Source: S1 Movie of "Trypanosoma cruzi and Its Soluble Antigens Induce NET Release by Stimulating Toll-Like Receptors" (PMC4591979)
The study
The authors work with human neutrophils and T. cruzi (Y strain), the parasite of Chagas disease. They ask how the two interact through neutrophil extracellular traps (NETs: released DNA carrying nuclear and granule proteins), and whether contact with NETs changes the parasite.

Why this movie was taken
It is the control of a pair. Trypomastigotes (the infective form) were kept for 1 h in HANKS buffer only, then put on a monolayer of LLC-MK2 cells (rhesus macaque epithelial line) for 2 h; cultures were then kept for 5 days. The partner movie uses parasites pretreated with NET solution. Unstained transmitted-light microscopy, one field, no fluorescent marker. Drawn blue arrows mark infected cells. The authors identify amastigotes in the supernatant as rounded parasites without motility, and count trypomastigotes there separately. No clock or scale bar is visible in the two frames seen; frame interval and magnification are not stated. The treatment is known from the caption, not from a label in the frames.

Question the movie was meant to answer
What do the host cells and the parasites around them look like, and what moves, in the control culture?

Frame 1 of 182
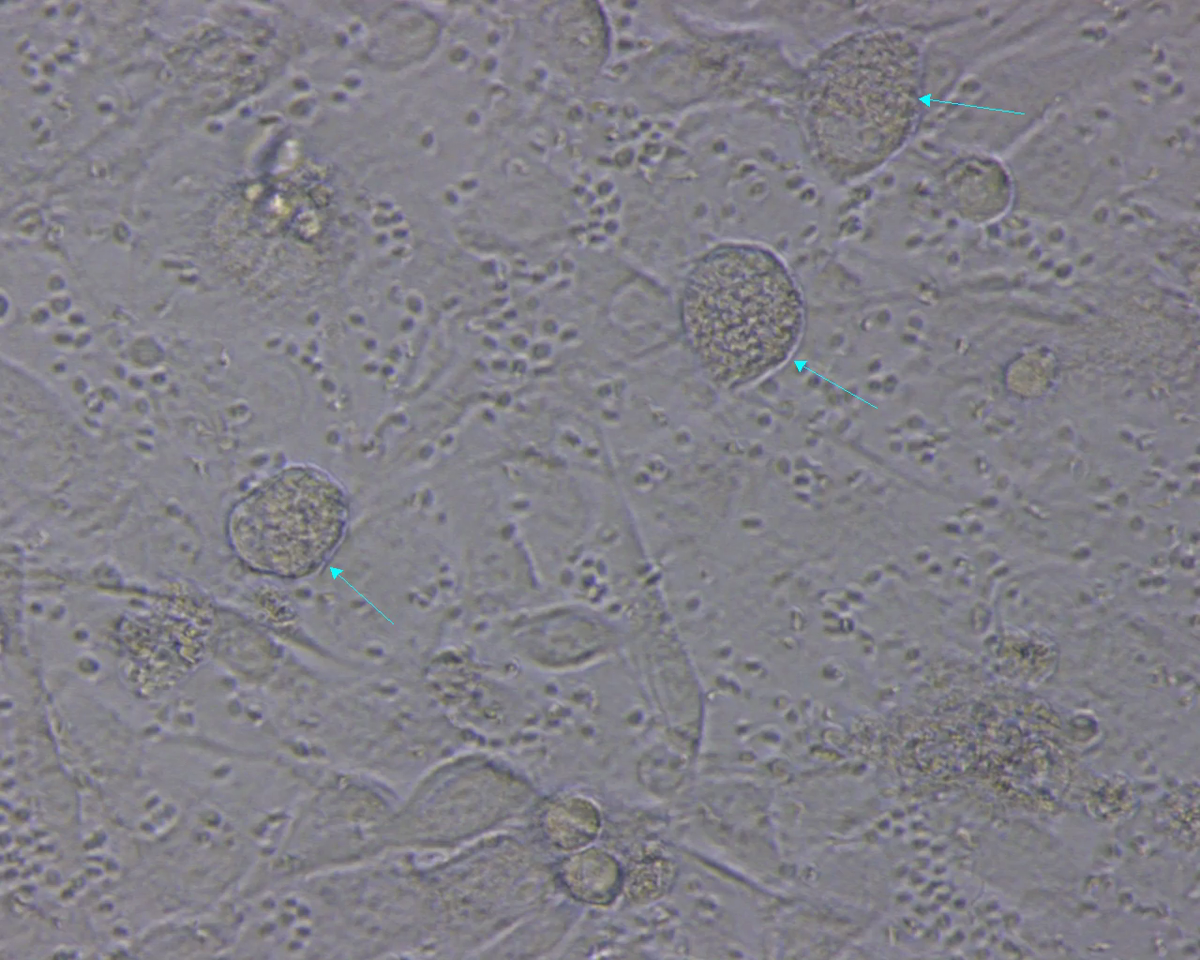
The Chagas parasite is multiplying inside kidney epithelial cells here, and the culture looks late in that cycle. In T. cruzi generally, a motile trypomastigote enters a host cell, escapes its vacuole into the cytosol, rounds up into an amastigote with only a stub of flagellum, and divides by binary fission. After several days the progeny normally turn back into trypomastigotes, which swim out as the cell bursts. These parasites met only buffer, so this control sets the baseline for asking whether NET contact alters that course.

The three arrowed LLC-MK2 cells are swollen or rounded and packed with fine granularity, as expected of cells crammed with parasites, though single parasites cannot be resolved inside them. Each keeps a smoother pocket at one edge. In the uppermost cell it is a clear rounded body with a nucleolus-like spot, so it is probably the host nucleus pushed aside by the load. Neighbouring cells remain flat and spread with clear nuclei, so infection is uneven. Ragged granular patches are probably dying or ruptured hosts. Many small oval bodies, roughly a tenth of an arrowed cell's width, lie singly and in clusters across the monolayer; their size suits amastigotes, but some could be debris, and some clusters may lie inside flat cells. One still frame cannot show motility, so whether live trypomastigotes are swimming remains open.

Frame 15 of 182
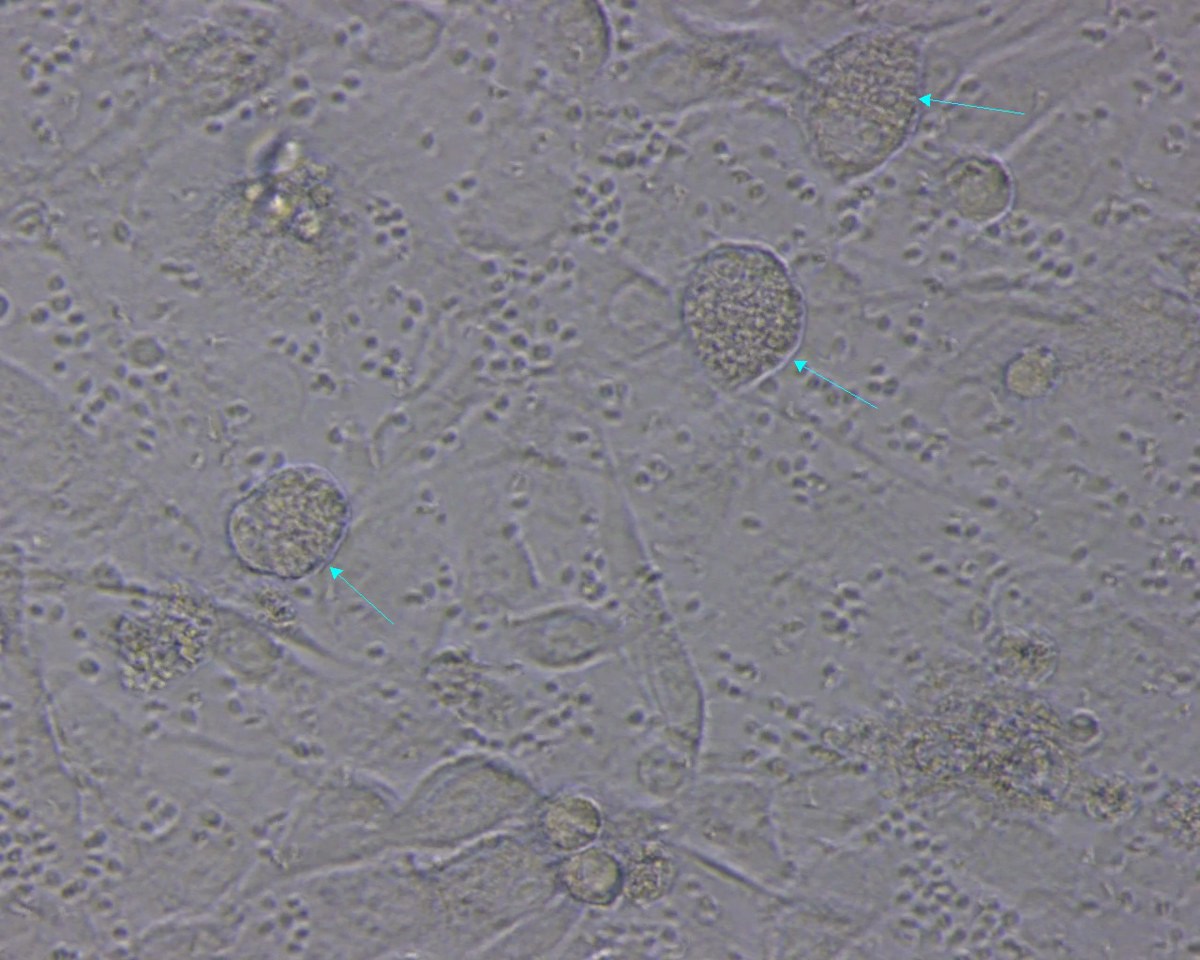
The parasites now divide into two behaviours against a host layer that barely changes. Most oval bodies keep their places, and their clusters and short chains remain recognisable, so they are settled on the monolayer or held inside flat cells. That lack of movement strengthens the amastigote reading, though debris would also stay put. Among them, dozens of slender bodies move. Two beside the oval chain between the upper two arrowed hosts bend, fold and straighten from frame to frame while staying within a body length or so of the same spot, and another flexes just outside the middle host's rim. Such self-driven bending is what a beating flagellum produces, so these are very probably trypomastigotes, which answers the question left open earlier. Many are wriggling in place rather than crossing the field, perhaps held to a surface by one end.

All three arrowed cells keep their outlines, and none bursts, yet their granular contents rearrange within a few frames. Wriggling parasites about to leave could churn the cytoplasm this way, since late intracellular trypomastigotes are known to be highly motile (PMC8262949), but Brownian jostling in a failing cell could look similar. The flat neighbours neither move nor round up, so this stretch is probably short compared with the infection cycle.

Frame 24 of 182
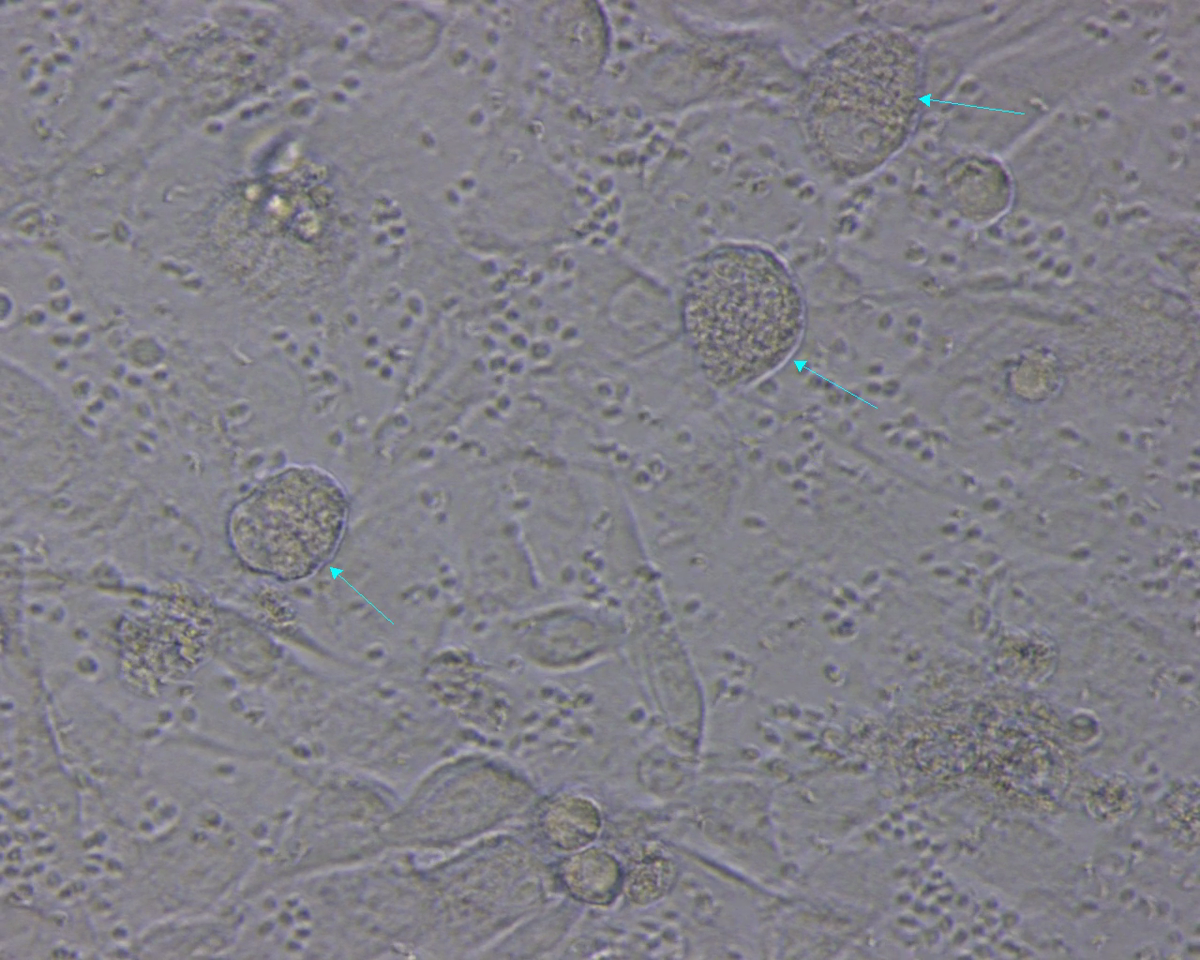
The parasites inside the arrowed hosts are probably still moving, while the cells themselves stay intact. Granules in all three keep changing arrangement within nearly fixed outlines, most clearly in the middle cell, whereas the large ragged patch, the small rounded cells and the flat cells keep the same texture. That contrast rules out image noise. The smaller ragged patch below the lowest host behaves differently: the half farther from that host churns as briskly as the arrowed cells, inside a faint outline, while its other half stays still. It is therefore probably a fourth parasite-loaded cell or a live remnant of one, not simply dead material. Packed, wriggling parasites fit best, perhaps turning into trypomastigotes. Amastigotes too are known to beat their short flagella inside host cells (PMC10128032), and Brownian motion remains possible. The uppermost host's smooth lower body stays still amid the churn, as its nucleus would.

Outside, slender bodies keep bending among settled ovals. One closes in on the small granular round cell and by the end lies against its rim, nudging it slightly. No host ruptures, so these frames do not show where the mobile parasites came from.

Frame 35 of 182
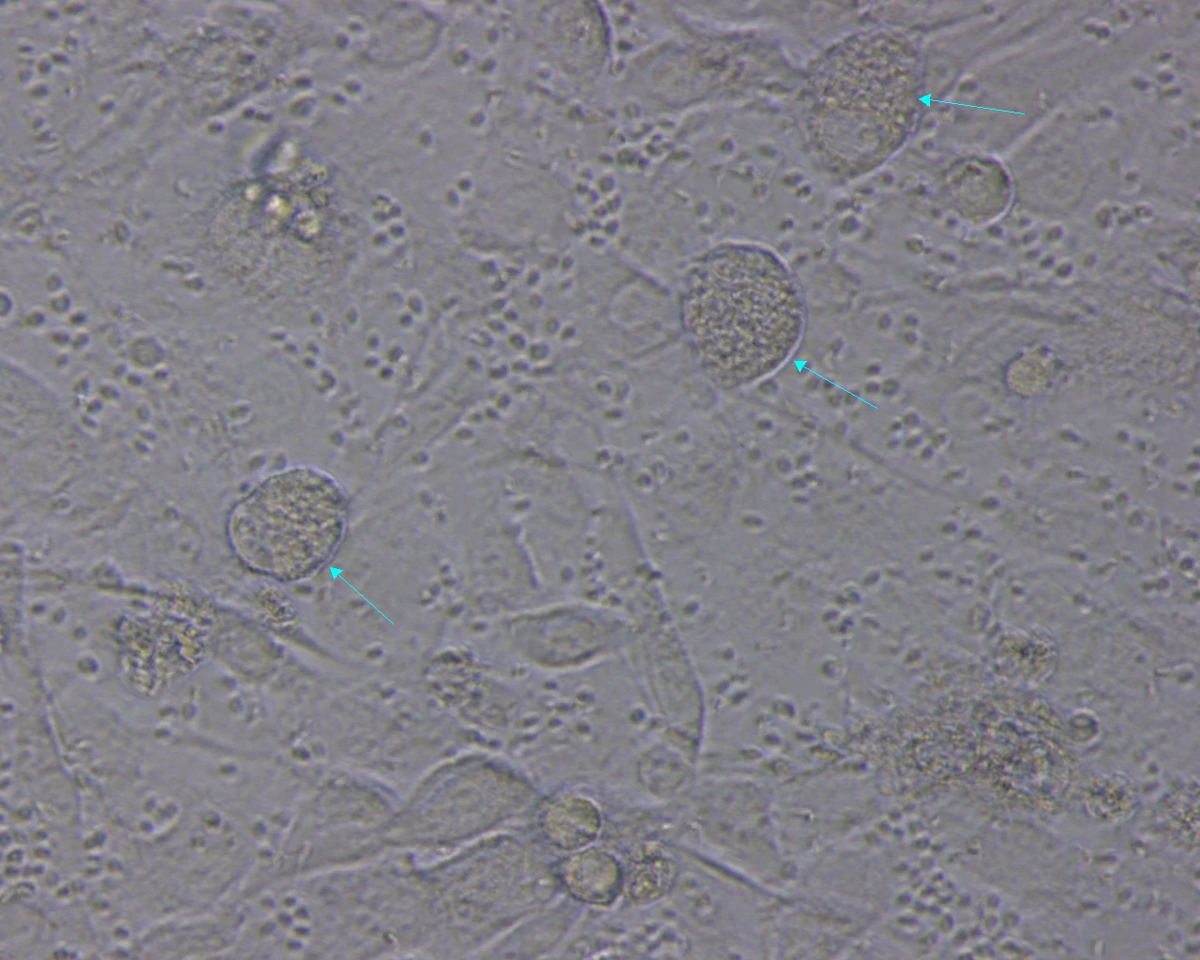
A slender, dark body now works its way around the rim of the small granular round cell: it shows at the cell's base, then along the side, and then higher up the same flank, bending as it goes. This ordered progress around a curved surface suits a trypomastigote gliding along or probing a dying cell better than loose debris, although two parasites taking turns cannot be excluded. Elsewhere the movement is more local. Next to the spindle-shaped neighbour, slender bodies bend and swing around the same few ovals throughout, and a small pale body tumbles in one place. A current or a shifting monolayer would not pick out particular bodies this way, so self-propelled parasites, many of them probably held by one end, are the better reading. The settled ovals beside them are probably amastigotes, on the cells or inside them.

The granules of all three hosts keep rearranging within steady outlines. The smooth, rounded body low in the uppermost host stays exactly where it was, with its nucleolus-like spot, so it is probably the host nucleus. No host visibly ruptures, so the churning has not yet led to parasite release.

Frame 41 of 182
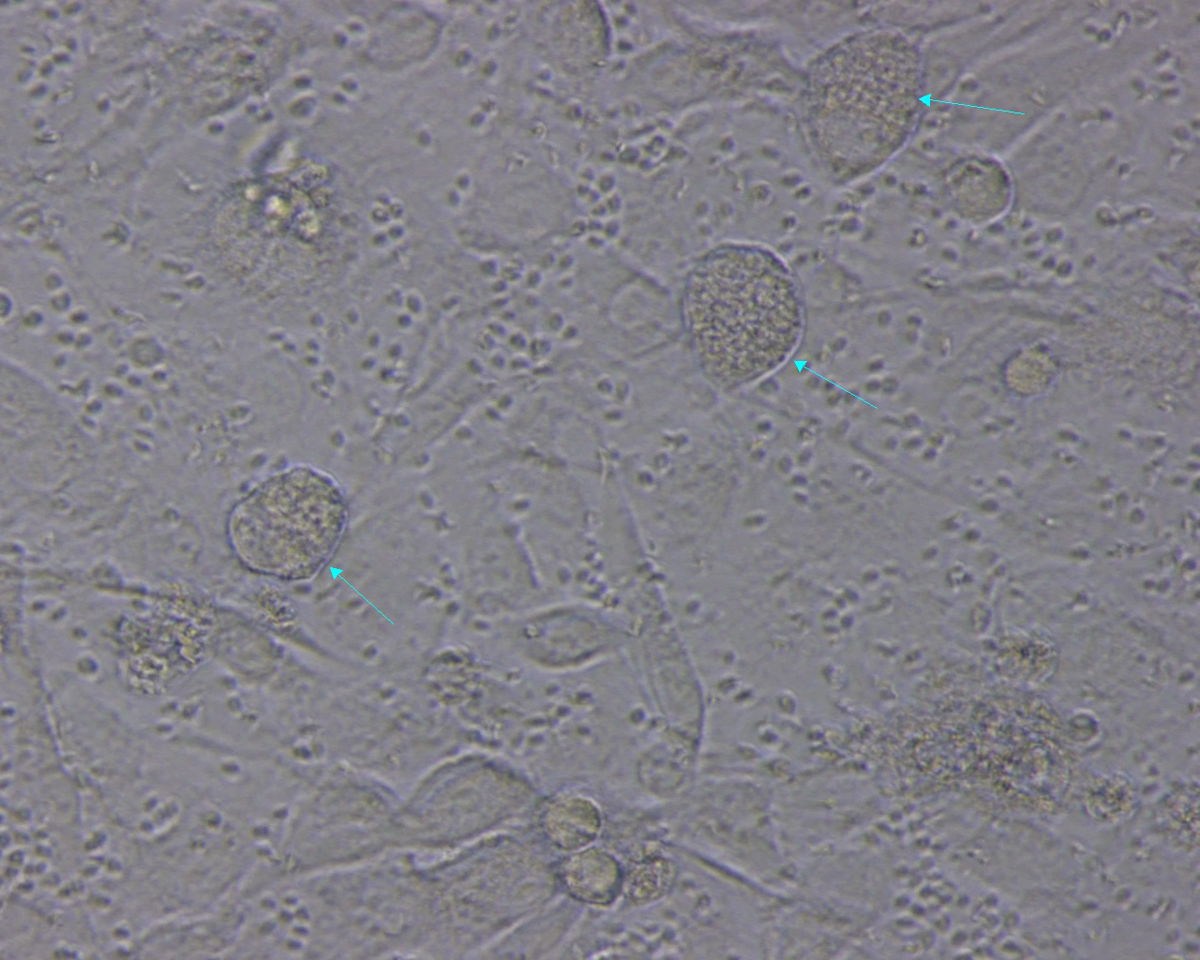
The parasite on the granular round cell has now reached its upper flank, where it stretches outward with one end on the rim and then folds back against the cell. An outer end that swings while the inner end stays put is what a trypomastigote attached at one end would show, so this is more likely a live parasite probing the cell than loose debris. A few compact dark spots elsewhere on that rim do not move and are probably part of the dying cell or attached material. Beside it, short slender forms keep changing orientation around the same oval clusters, whose members barely shift.

The granules of all three arrowed hosts keep rearranging inside intact outlines. The lowest host keeps a smoother zone on the side away from its arrow, as it has from the start. Like the smooth body in the uppermost host, this zone does not share in the churn, so it is probably a nucleus displaced by the parasite load. Continued churning without rupture shows that internal movement alone does not mean immediate release.

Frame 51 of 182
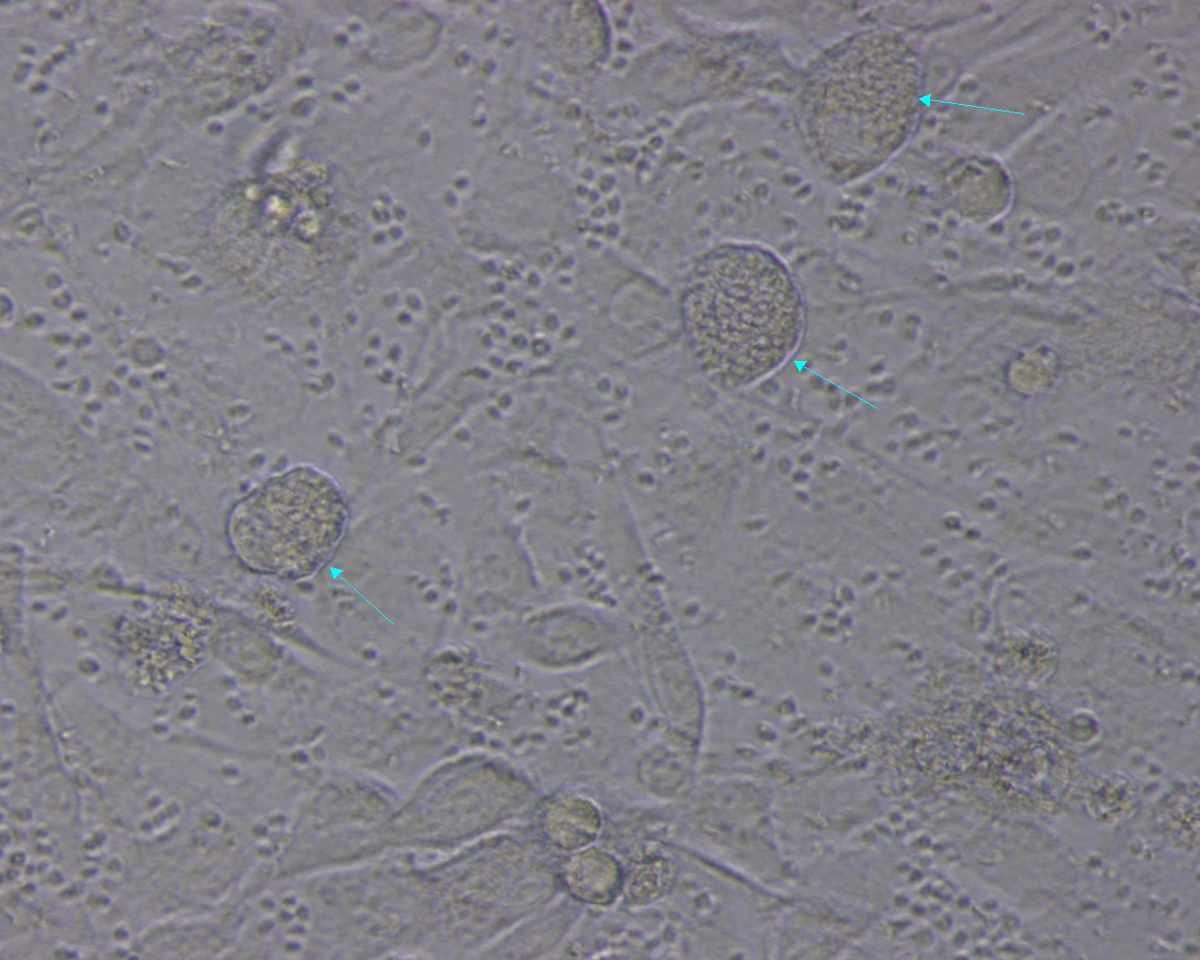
The parasite that had been working around the granular round cell has left its rim by the middle of this interval, and only the fixed dark spots remain there. The visit was therefore temporary, and nothing shows the parasite entering the cell. Just outside the middle host, a pale, slender body wriggles beside one oval body and stays with it from view to view. It is probably a trypomastigote held near that spot, and others flex among the settled, probably amastigote, parasites farther out. Oval pairs and clusters barely shift meanwhile.

Parasites probably keep moving inside hosts that still hold them. Granules in the middle host change arrangement repeatedly without drifting in one direction or leaving its smooth edge, as expected of many crowded bodies moving independently. The smoother zones in the uppermost and lowest hosts keep their places, which supports reading both as nuclei rather than temporary gaps between parasites. No arrowed cell opens.

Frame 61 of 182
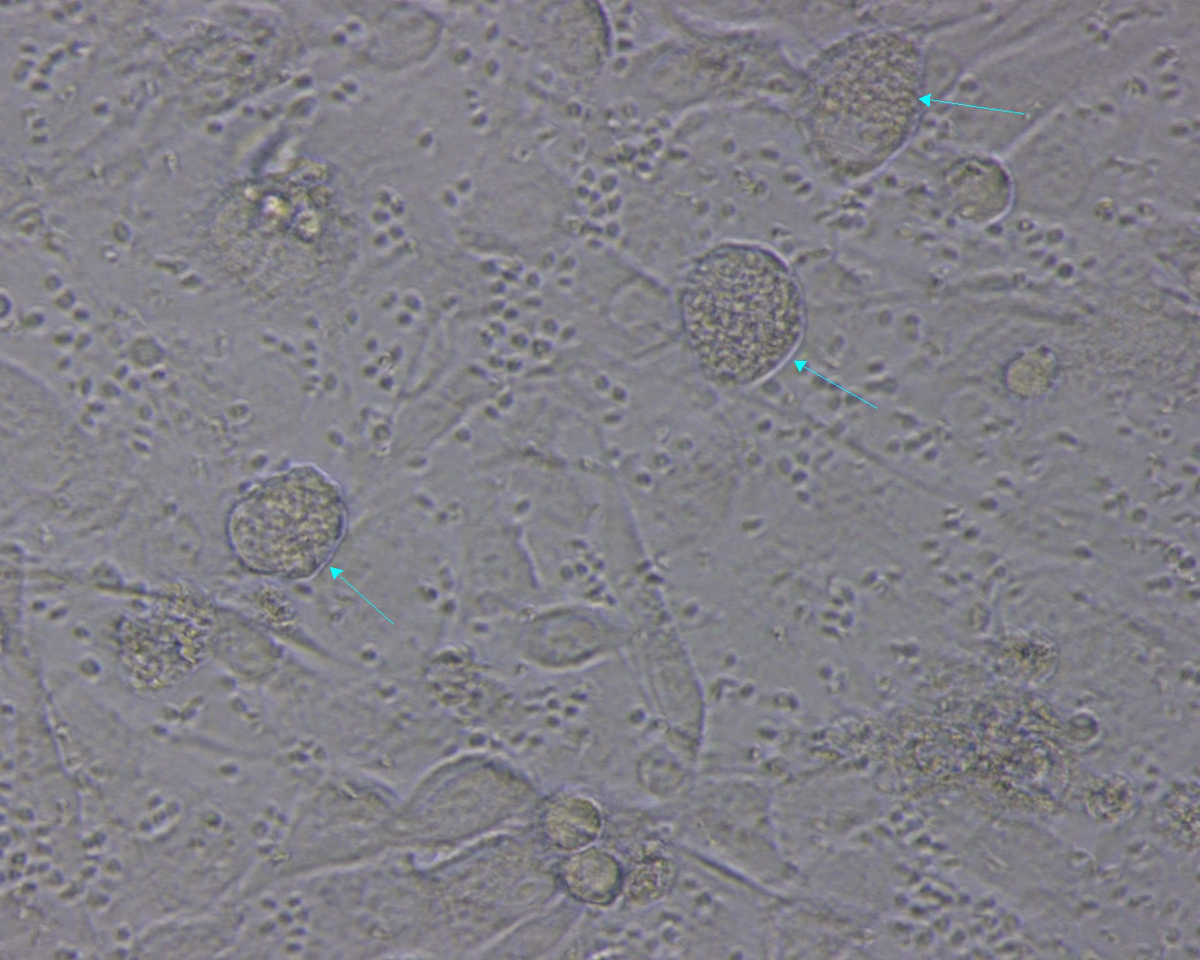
A parasite just outside the middle host is wriggling in place, not passing through. The pale, slender body beside the same oval bends, swings and shortens in successive views but never leaves it, so a trypomastigote held by one end fits better than one crossing the focal plane. Others do the same farther out, while the ovals beside them keep their arrangement. In this patch, motile and settled parasites thus stay side by side. Closeness to the host does not show that the parasite came from inside, because the host's rim stays unbroken.

Granules in all three arrowed hosts keep rearranging without the cells shrinking, leaking or collapsing. Their membranes therefore probably still confine the parasites, whether the churning comes from flagellar beating or from passive jostling. Flat neighbours also hold their shape, so there is no sign of a new wave of host damage over this interval.

